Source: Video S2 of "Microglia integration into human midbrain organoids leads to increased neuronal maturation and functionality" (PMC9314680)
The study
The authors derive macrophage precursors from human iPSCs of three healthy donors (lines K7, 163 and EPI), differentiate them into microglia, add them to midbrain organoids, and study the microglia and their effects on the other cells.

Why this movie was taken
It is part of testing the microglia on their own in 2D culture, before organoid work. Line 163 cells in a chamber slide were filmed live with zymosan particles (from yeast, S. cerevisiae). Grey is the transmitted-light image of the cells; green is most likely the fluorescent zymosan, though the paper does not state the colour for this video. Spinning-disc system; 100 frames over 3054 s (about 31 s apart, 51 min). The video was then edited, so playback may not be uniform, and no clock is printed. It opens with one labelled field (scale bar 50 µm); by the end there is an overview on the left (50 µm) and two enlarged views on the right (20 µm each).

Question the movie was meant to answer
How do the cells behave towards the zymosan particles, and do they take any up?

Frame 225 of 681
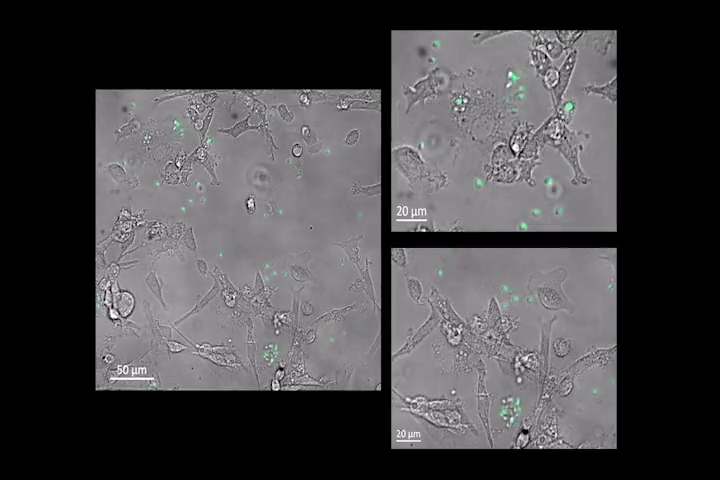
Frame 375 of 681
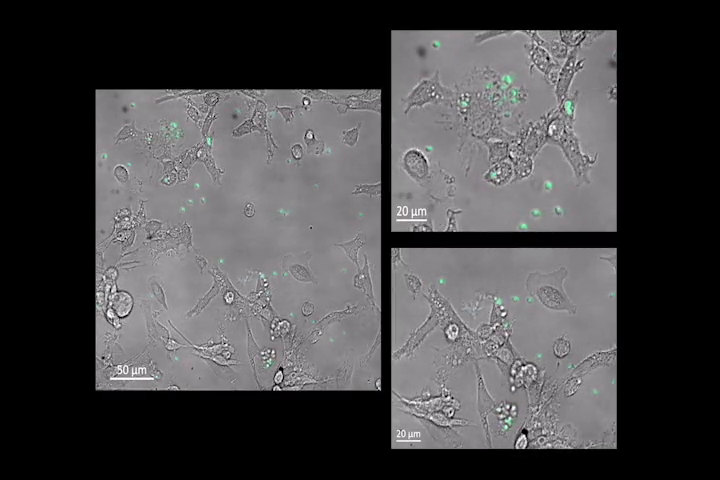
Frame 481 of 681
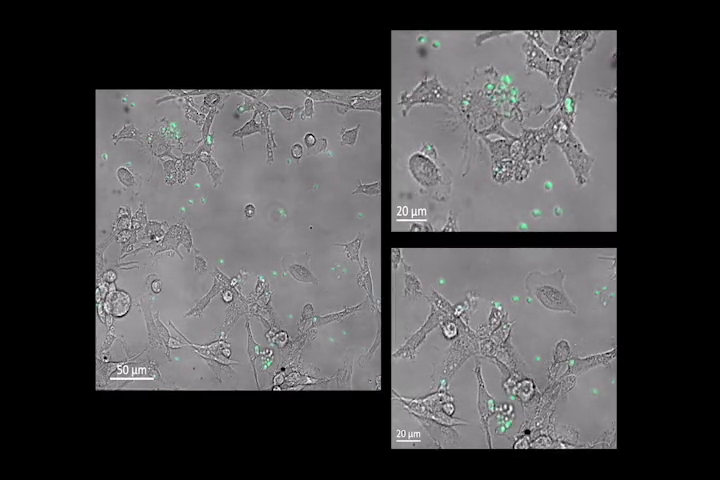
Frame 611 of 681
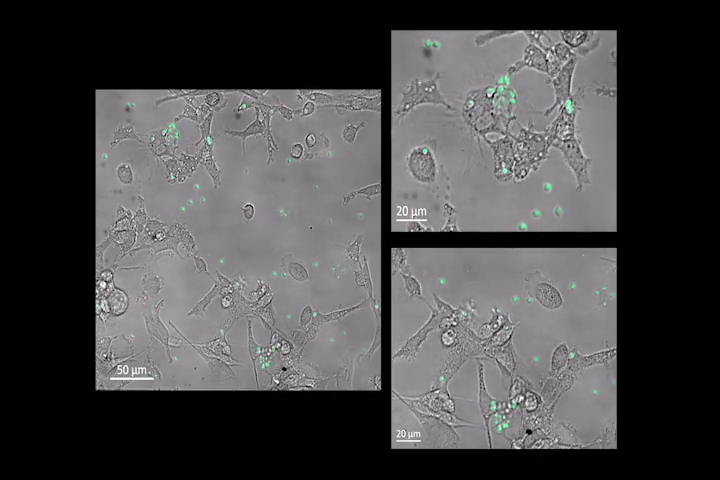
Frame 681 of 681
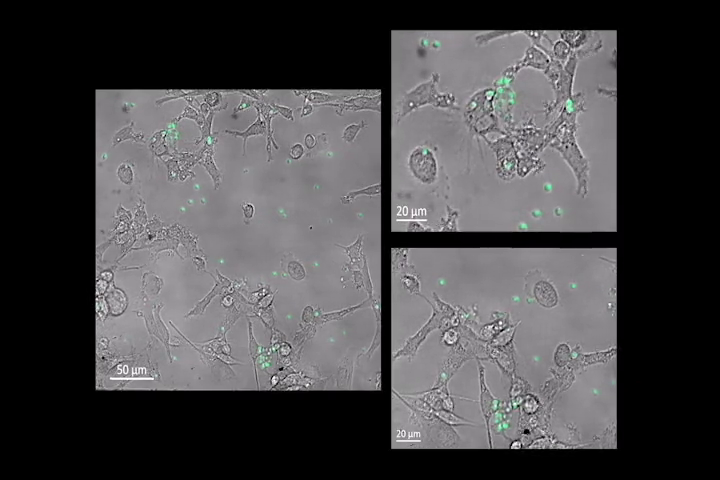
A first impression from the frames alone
One cell gathers two separate zymosan loads from opposite sides while its nucleus stays nearly still. Seen: the cell spreads a ragged margin over the particle group on one side by about frame 375, then retracts into a compact rounded lobe. Its older load on the other side also shifts toward the nucleus (my notes give about 6 and 10 µm, with the nucleus moving less than about 4 µm). Known: macrophages ruffle and use actomyosin contraction during particle uptake. Inference: the converging loads suggest whole-cell contraction around multiple targets. Crawling would carry the nucleus along, and drift would move both loads in the same direction. A bound but not internalized load would also be hauled in this way, so gathering and engulfment may be separate steps.

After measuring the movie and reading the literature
A shrinking microglial cell draws two loads together
In one human microglial cell, an early yeast-particle load and a later group of particles on its other side moved about 16 µm closer together while the nucleus shifted about 3 µm, apparently because the spread cell drew in its edges, an inward movement that had begun on one side before the later group arrived.

The observation holds, in one cell of one movie. A flat granular microglial cell carries one green particle with refractile bodies on its left. A first right-hand particle is detected at frames 81-89, and the main group settles at about 198-225. From frame 225 to 681 the two loads go from 40.4 to 24.0 µm apart while the nucleus moves about 3 µm. Most free particles move about 1 µm or less, so drift is not the cause.

What could not be tested comes first for the interpretation: there is no membrane, actin or depth signal and no inhibitor, so bound against engulfed, and actomyosin, are open. What is seen favours retraction of the cell. Twelve markers fit one converging field (R2 0.80, leave-one-out 0.64). A separate grid of image patches shortens on both axes in 9 of 9 windows centred on this cell, but in only 3 of 686 windows in Video S1 and 22 of 741 in S3. Texture without particles converges as well.

Several measurements go against the first reading. The left load moved about 4 µm inward by frame 77, before any right-hand particle was detected, although much of that is one jump that may be an editing cut. The nucleus is not always still: it moved 6-9 µm during frames 5-129, so part of the early movement may be a shift of the whole cell. The sides are out of step, the right moving mainly before frame 375 and the left mainly after 475. The fit fails leave-one-out in three of five short windows, and the right group does not compact. That group ends beside the compact lobe, across a dark boundary, so a neighbour or separate lobe may hold it. 'Contraction around multiple targets' is thus supported as a description of the late shape change, not as a response to two targets.

There is no clear repeat in 2 other live movies. One S3 cell draws in a process with its particles, a one-sided relative.

The paper reports uptake only. Its text, Figure 1, supplement legends and Videos S4 and S5 show fixed or uncounted uptake, with no gathering described. The nearest opened work has microglial lamellipodia extending and then retracting with their target through actin/myosin contraction. What remains new is the measured two-sided case in one cell. Membrane and F-actin reporters with z-stacks, and myosin II inhibition before and after a second load, would decide more.

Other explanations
1. Two separate ordinary movements, phagosome transport on the left and ruffle hauling on the right: about 22% alone, and probably contributing. For: unequal timing; the left load outruns its neighbour granule. Against: unloaded texture also converges; the left load's average, roughly 0.3 µm/min or less (inferred; the edited clock is uncertain), is below the 2.3 µm/min of 3 µm beads in a check.
2. The right load belongs wholly or partly to another cell or lobe: about 10%, and unresolved. For: dark boundary and strands to lower neighbours, frames 465-601. Against: it fits the same field.
3. Cell translocation: under 5% for frames 225-681 (nucleus about 3 µm). Not excluded for frames 5-129, when the nucleus moved 6-9 µm, so the early left-load movement may be part of a whole-cell shift.
4. Drift, zoom or focus: under 2%.

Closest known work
Nearest: PMC6427835 (passages read): in microglia, filopodia and lamellipodia extend and engulf myelin debris, then retract and internalize it by actin/myosin contraction. Same: extend, then retract with the target. Left as new here: measured gathering of two opposed, sequentially acquired loads in 1 cell, with zymosan.
PMC5719076 (passages read): phagosomes of 3 µm beads move persistently to the nucleus, dynein-dependent. Differs: transport within the cell.
PMC3791455 (passages read): filopodia hold surface-bound E. coli and lamellipodia lift them; it cites earlier work on filopodia pulling targets. Holding and uptake are separable there too; the bacteria were not drawn inward.
PMC9674339 (passages read): zebrafish microglia engulf one apoptotic neuron at a time. Differs: here acquisition was sequential and only the gathering overlaps.
PMC8585483, PMC9180445 (abstract openings only): actomyosin in target constriction; macrophage contraction after LPS/IFNγ.

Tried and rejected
Drift or zoom: rejected. Crawling: rejected for frames 225-681, not for frames 5-129. Contraction started by two loads together: not supported. Uniform contraction throughout: not held up in short windows or within the right load. Repeat in S1 and S3: no clear case; the S3 contracting windows form one cluster (about 519-551, 108-156) plus one isolated window, and I did not assign that cluster to single cells. One intended still landmark in the overview (seed 175,171) jumped and was discarded; the other (313,184) held. Cell area was not measured: the thin early margin is too faint to segment reliably.

